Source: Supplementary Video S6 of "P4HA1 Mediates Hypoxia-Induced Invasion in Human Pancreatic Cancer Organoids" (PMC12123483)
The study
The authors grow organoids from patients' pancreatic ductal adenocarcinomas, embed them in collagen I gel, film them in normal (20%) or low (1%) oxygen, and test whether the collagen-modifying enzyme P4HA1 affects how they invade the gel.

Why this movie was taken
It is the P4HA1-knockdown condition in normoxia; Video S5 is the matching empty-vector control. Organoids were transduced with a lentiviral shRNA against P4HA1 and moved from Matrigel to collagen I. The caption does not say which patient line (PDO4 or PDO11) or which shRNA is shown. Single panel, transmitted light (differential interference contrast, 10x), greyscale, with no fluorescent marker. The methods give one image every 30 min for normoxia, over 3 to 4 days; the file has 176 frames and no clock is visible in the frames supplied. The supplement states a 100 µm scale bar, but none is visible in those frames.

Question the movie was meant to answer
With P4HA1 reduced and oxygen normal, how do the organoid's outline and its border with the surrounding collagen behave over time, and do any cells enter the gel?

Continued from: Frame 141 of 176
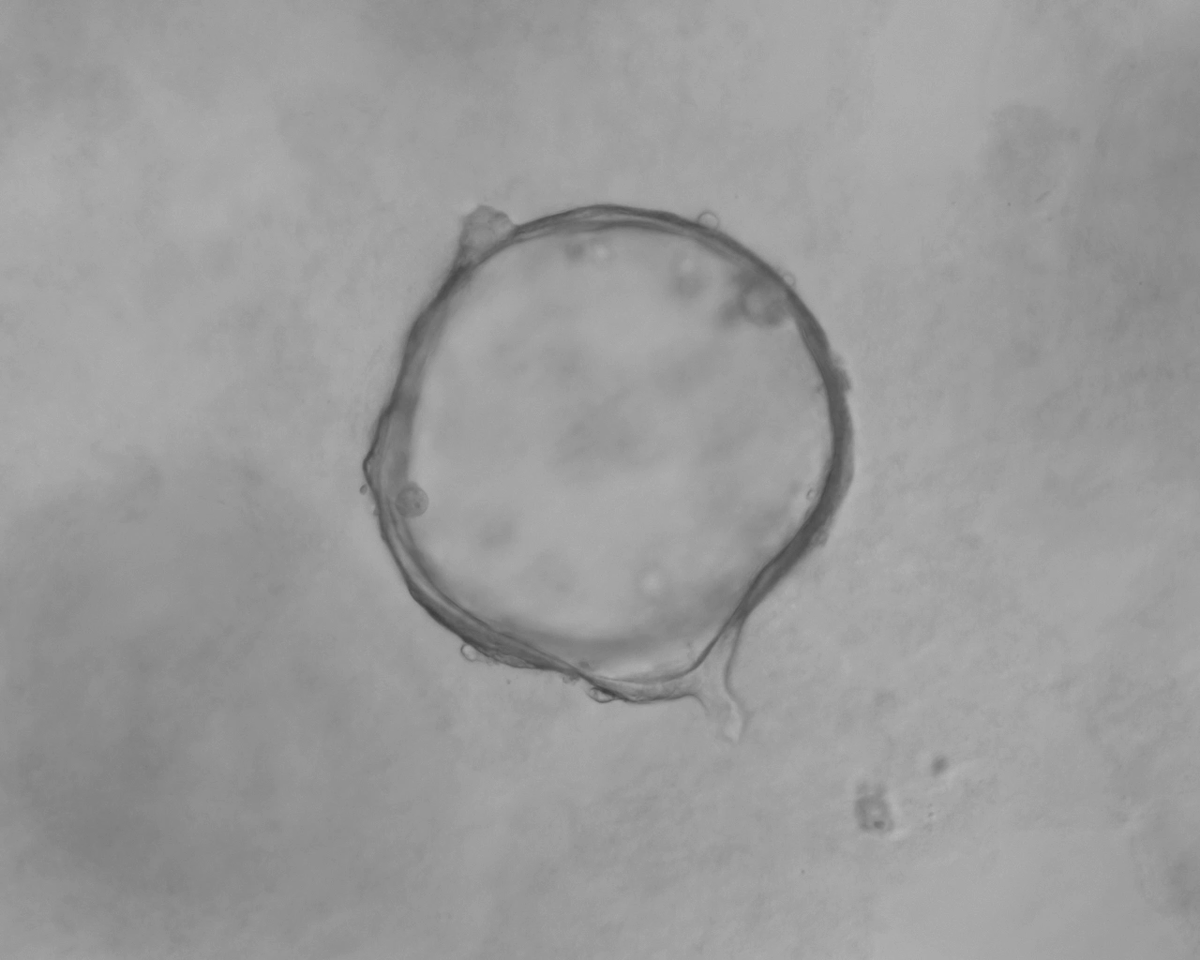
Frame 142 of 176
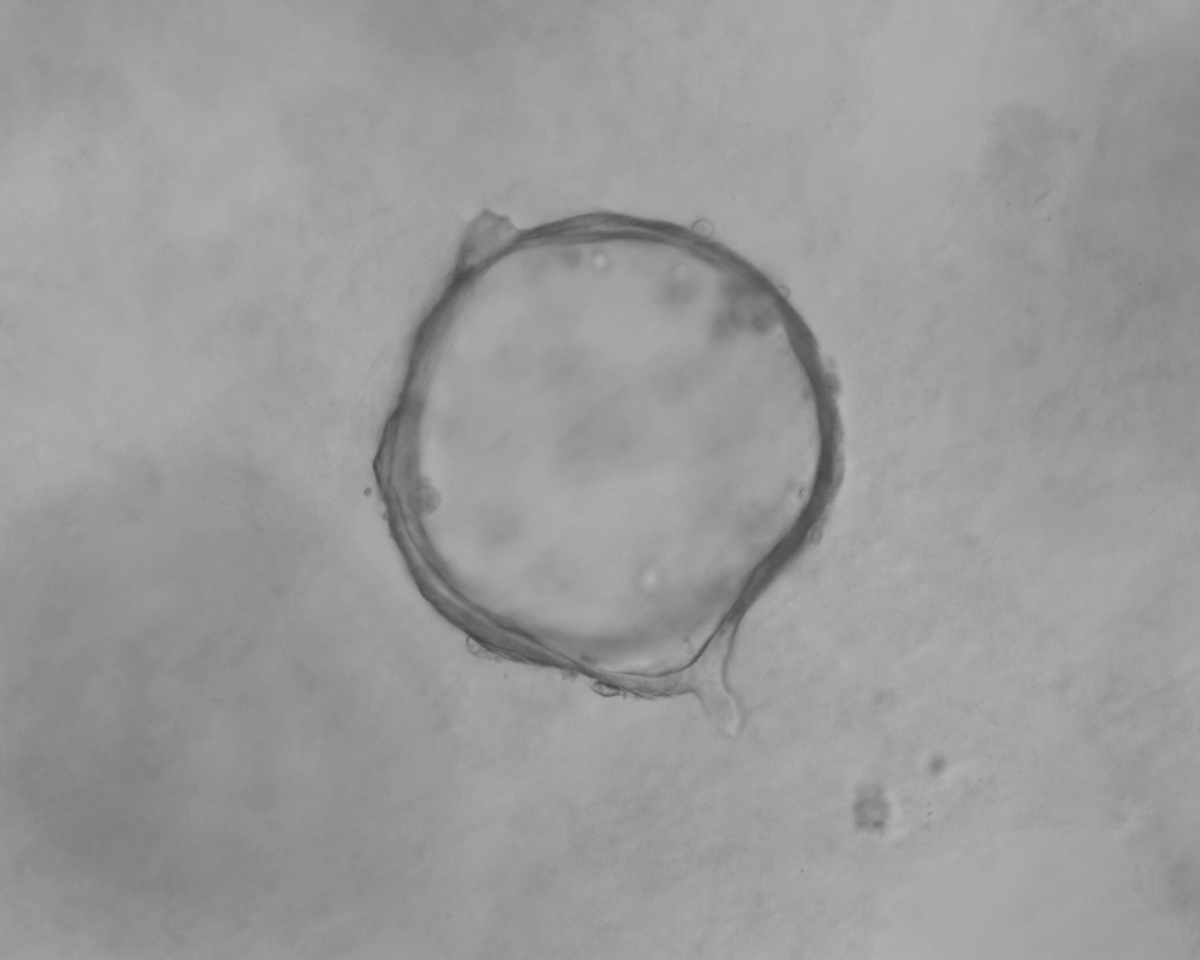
The epithelium is now clearly in a fourth leak: within 30 min the cyst narrows by another 3–4%, about a tenth of its volume if near spherical and slightly faster than in the step before. The loss again speeds up after a small start, as in the first and third collapses, which fits a junctional opening that widens under tension, though no breach is visible. So far it is milder than those. The wall recoils and thickens, especially along the top and right flank, and the left flank sharpens to a corner.

The upper left dome and lower right projection retreat less than the flanks, so both probably hold on to collagen. The dome becomes taller and more angular as the wall drops away beneath it, probably through recoil, while the projection's tip draws back slightly without advancing. No cell detaches.

The swollen vesicle in the shed clump loses its clear outline; it may have collapsed or left focus.

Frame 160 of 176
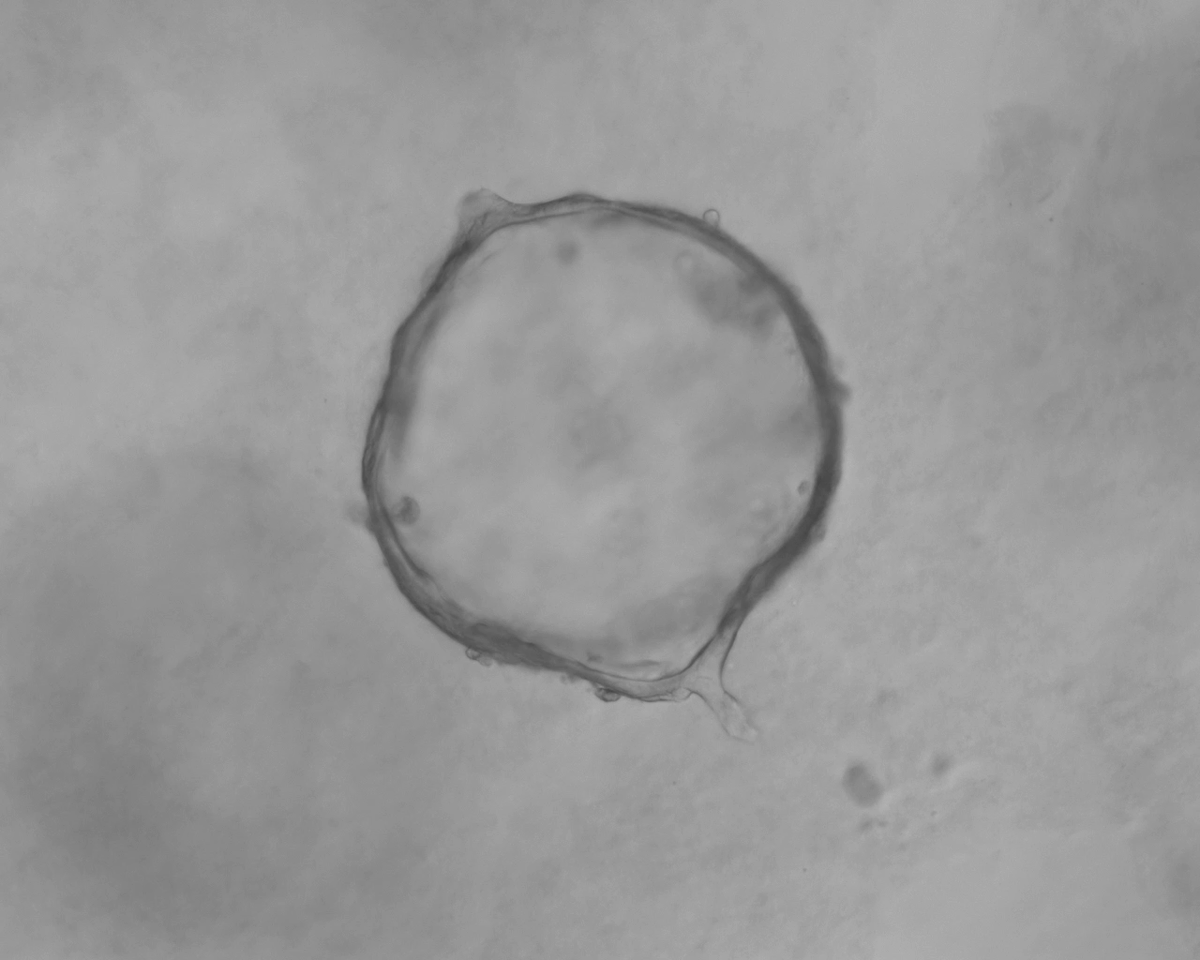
The epithelium stops its fourth leak early and refills without the slow restart seen after the first and third. The cyst widens by roughly 6–7% over about 4.5 h, regaining all the recent loss, and holds that size for some 2 h. It then narrows by about 2% within a single 30-min step, mostly across its flanks, and afterwards stays near the new size. This is probably another minor leak that resealed at once, although contraction or reshaping of the wall could contribute, since the left flank rounds while the top becomes more angular. The cyst ends about 10–15% larger in volume than at the start of this interval.

The lower right projection broadens into a blunt, cell-sized end containing fine granules, then tapers and reaches slightly farther into the gel. Repeated remodelling at a fixed base supports active protrusion against collagen. The upper left dome merges into the advancing wall, then re-emerges as a pale cap. A small blurred tuft on the left flank could be a protrusion or debris. No cell detaches.

The body on the left lining darkens and compacts, consistent with a dying extruded cell. The isolated cell leaves its neighbouring fragments, briefly extends a thin process and ends oval, having moved by just under its own width; it is still motile.

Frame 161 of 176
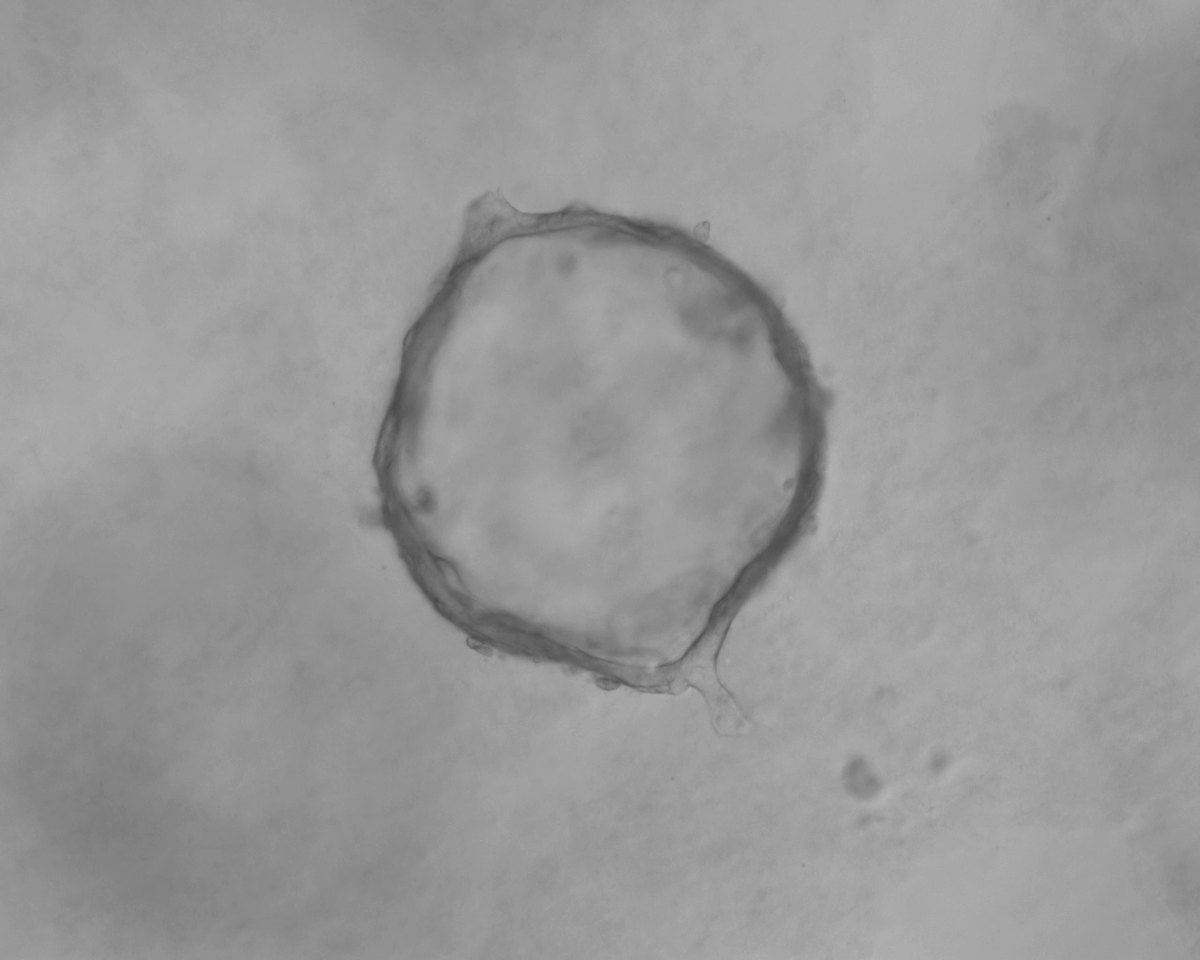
The epithelium has a fifth large leak, about 9.5 h after the fourth: within 30 min the cyst narrows by about 6% across and 4–5% in height, roughly 15% of its volume if near spherical. The minor loss came some 2.5 h earlier and had already stopped, so it was not simply the first step of this one; it may instead show that the seal was weakening. No breach is visible, and the shed bodies stay inside.

As tension drops, the wall recoils and thickens, and a loop of excess lining buckles into the lumen at the lower left, like the wrinkles of the first collapse.

The upper left cap stays near its former height while the wall drops beneath it, becoming a taller, pointed peak, and the lower right projection's tip barely moves, so both probably grip collagen. The left tuft also stays behind, suggesting anchorage or debris lodged in the gel. None of these advances appreciably into the gel, and no cell detaches.

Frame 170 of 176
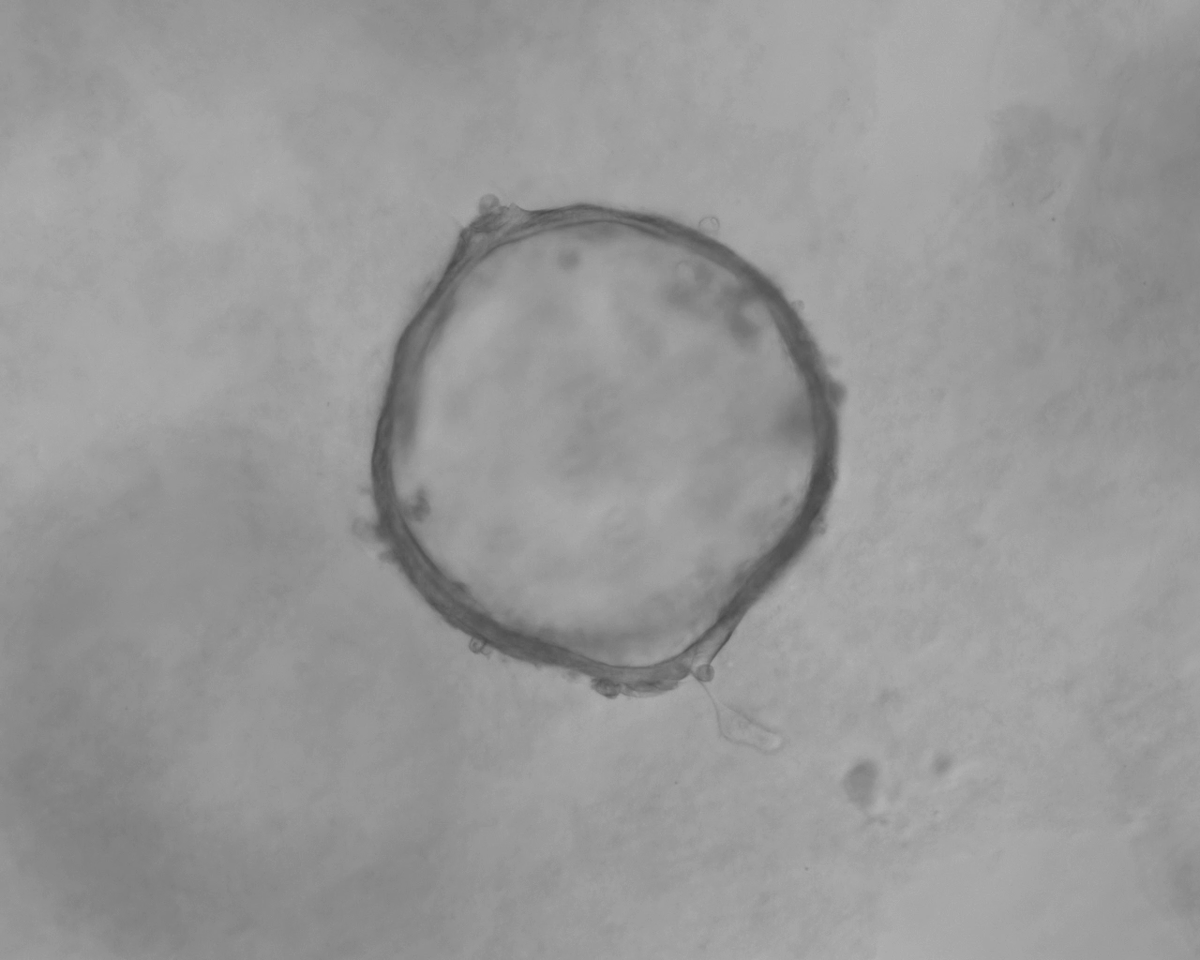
The epithelium stops leaking and starts to refill. The cyst holds its size for about 2 h, then widens by roughly 3% over the next 2.5 h (some 9–10% in volume if near spherical). As the wall stretches again, the buckled loop of lining at the lower left flattens away.

The lower right projection remodels furthest. Its neck thins to a fine thread while its pale, elongated end moves deeper into the collagen, mostly before the wall re-expands, so neither recoil nor being pushed explains the advance. The end is cell-sized and granular with a blunt front and a trailing thread, the shape of a single cell pulling away, but no nucleus is clear and it is still tethered. A small round body appears at its base, perhaps a bleb or rounding cell.

The upper left peak also lengthens outward for several hours and gains a rounded tip, again without recoil, so it too is probably an active protrusion. It then collapses to a low cap within a single 30-min step, too fast for the slow swelling to engulf it, so it probably lost its grip and retracted. An oval outline appears in the cap as it drops, and a rounded body bulges from its surface 30 min later; this may be the protruding cell rounding up.

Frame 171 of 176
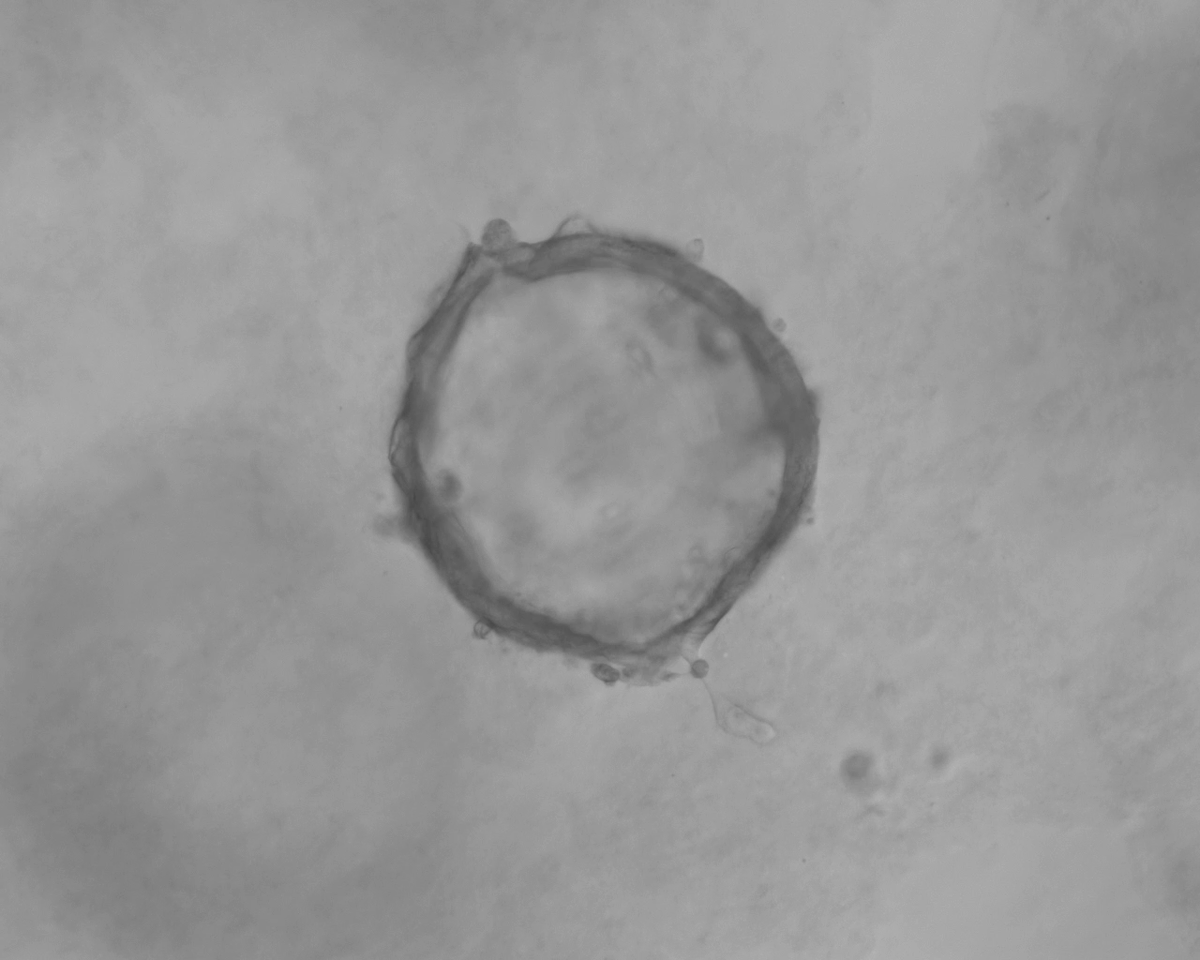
The epithelium leaks for a sixth time, only about 5 h after the fifth: within 30 min the cyst narrows by about 8%, losing a fifth or more of its volume if near spherical. The seal that allowed the brief refill was therefore weak. As tension drops, the wall recoils and thickens, especially along the top and right flank.

For the first time there is a candidate leak site. Beside the upper left cap, the dark wall is interrupted by a pale gap, directly beneath the rounded outer body, but this could also be thin or out-of-plane wall, and no outflow is visible.

Thin loops lift from the top and left flank as the wall retreats, probably blebs or cell edges still attached to collagen. The lower right projection keeps its thread and elongated end, which shifts slightly inward rather than advancing. The nearby isolated cell shifts the same way, so recoiling collagen may carry both. No cell detaches.

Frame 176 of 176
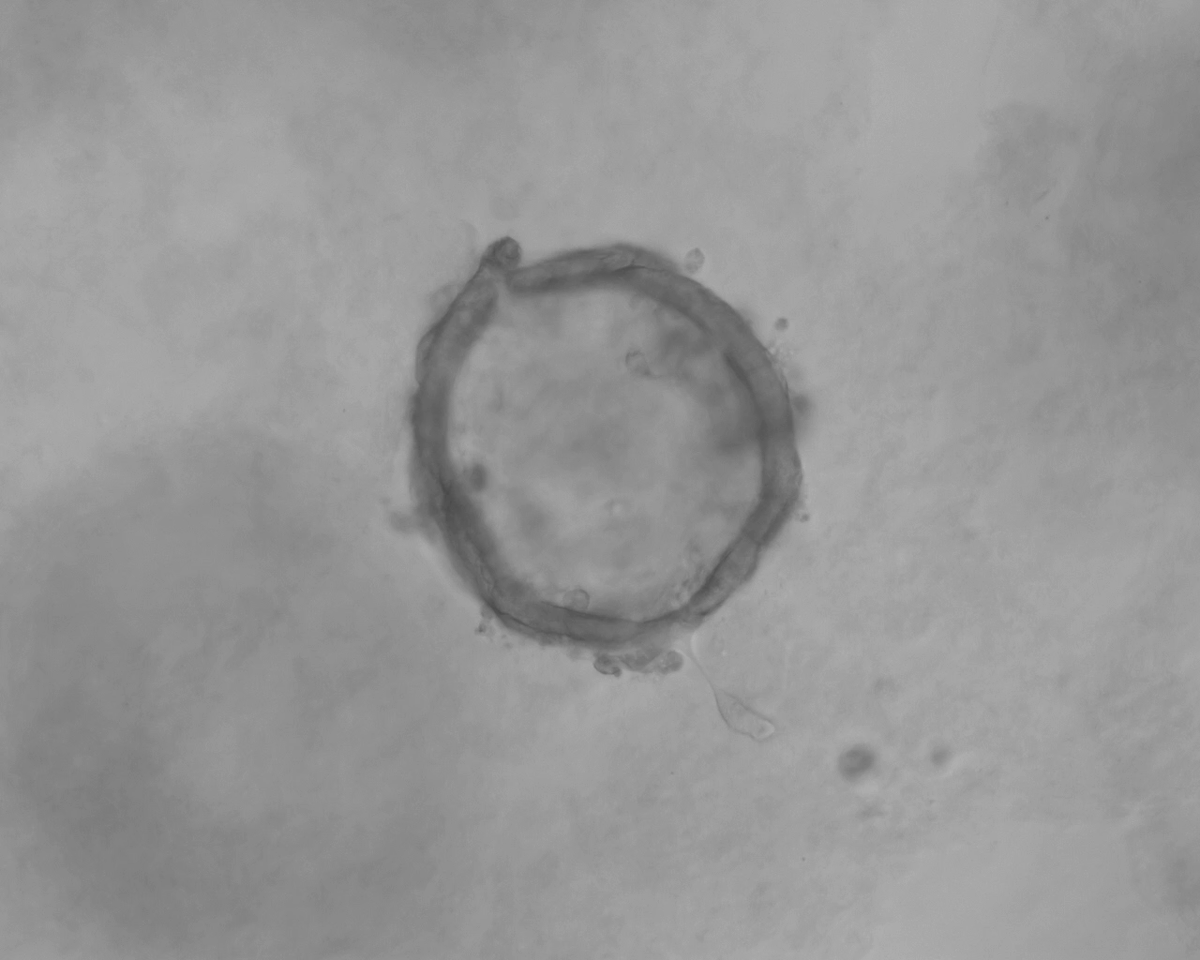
The epithelium keeps losing fluid to the end, but slowly: over 2.5 h the cyst narrows in small steps by about 9% across and 5–6% in height, roughly another fifth of its volume. Earlier collapses stopped or paused sooner, so leakage now probably outpaces secretion persistently, though weaker pumping or actomyosin contraction could contribute. The wall recoils and thickens almost all round. Within 30 min dark tissue bridges the pale gap at the upper left, and only a notch on the luminal side shows at the end, so the case for an open breach there weakens while the leak goes on. The rounded body above it moves inward with the wall, so it is attached there.

The thin loops on the top withdraw within 30 min, so they were transient. The lower right projection's granular, cell-sized end stays nearly in place while the wall retreats, its thread stretching between them to a pale foot on the wall, which supports a grip on collagen. The round body at its base joins the clump under the wall, so it was separate.

Over about 3.6 days the border stays largely closed: this one tethered projection reaches farthest, and no cell visibly leaves. Whether knockdown explains that cannot be told from this film alone.

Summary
The carcinoma cells form a closed epithelial cyst that probably inflates by moving ions and water into its lumen behind tight junctions, as human pancreatic duct organoids do (PMC10307727), while integrins probably grip the collagen. The cyst swells from the start, then collapses at about 5–5.5 h. It reseals and refills, with further large losses near 19.5 h and 36 h and a minor one near 29 h. Each loss is quick and the wall recoils and thickens, as expected if stretched junctions open briefly, though no outflow is ever seen. It then holds for about 34 h and is largest, roughly 1.6 times its starting diameter, between about 67 and 76 h, with a partial leak at about 70 h in between. A minor loss follows near 77 h and large ones at about 80 and 85 h, the last running on slowly to the end at 87.5 h, when the cyst is still about 1.3 times its starting diameter. From about 27 h a small lower right tip appears, broadens into a wedge and later becomes a thin projection anchored in collagen. An upper left point forms, sharpens, lengthens and then abruptly retracts.

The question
Partly answered. The outline expands and shrinks repeatedly, staying rounded to gently angular, and the border remains mostly smooth and closed (frames 1, 39, 96, 142). No multicellular strand enters the gel and no cell visibly detaches. The exception is the lower right projection: forked or rounded around frames 137–142, it becomes a cell-sized, granular body on a thread by frames 170–176. This is limited local entry into collagen, probably by one cell; without a nuclear marker that is unsettled. Part of the final separation comes from the wall retreating. In the matching empty-vector film (Video S5), a smaller organoid with several lumens collapses at about 3 h, does not become a round cyst again, and sends out several protrusions; separate bodies lie in the gel nearby from about 60 h. The knockdown organoid is clearly the less invasive of these two. But a second empty-vector film in normoxia (Video S7) shows a largely closed cyst with one small point, so single organoids vary and this one cannot show that P4HA1 knockdown is the cause.

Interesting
First, the cyst has six large leaks and at least two minor ones, at sizes that rise until about 70 h and at shorter intervals near the end. Junctions may fail under tension, then seal less well; I am confident of the cycles, less of the cause. The control's early collapse shows that sudden deflation does not require knockdown. Fluorescent dextran, a ZO-1 reporter, CFTR inhibition and blebbistatin would separate leakage, secretion and contraction.

Second, the final wall looks much thicker than when the cyst had the same diameter at about 26.5 h, so the epithelium has probably gained tissue through growth or division. I am moderately sure, because the focus changed and affects apparent thickness. A nuclear reporter, EdU and 3D imaging would test it.

Third, two protrusions, lower right and upper left, hold their place while the wall recoils and then lengthen without recoil. The first ends as a tethered, cell-shaped body; the second collapses within 30 min, and a rounded body appears there, next to the wall gap seen at the last large leak. Perhaps a retracting cell weakened the wall, but the order of events alone cannot show it. Nuclear and membrane labels, collagen reflection imaging and integrin blockade, compared across many control and knockdown organoids, would test it.

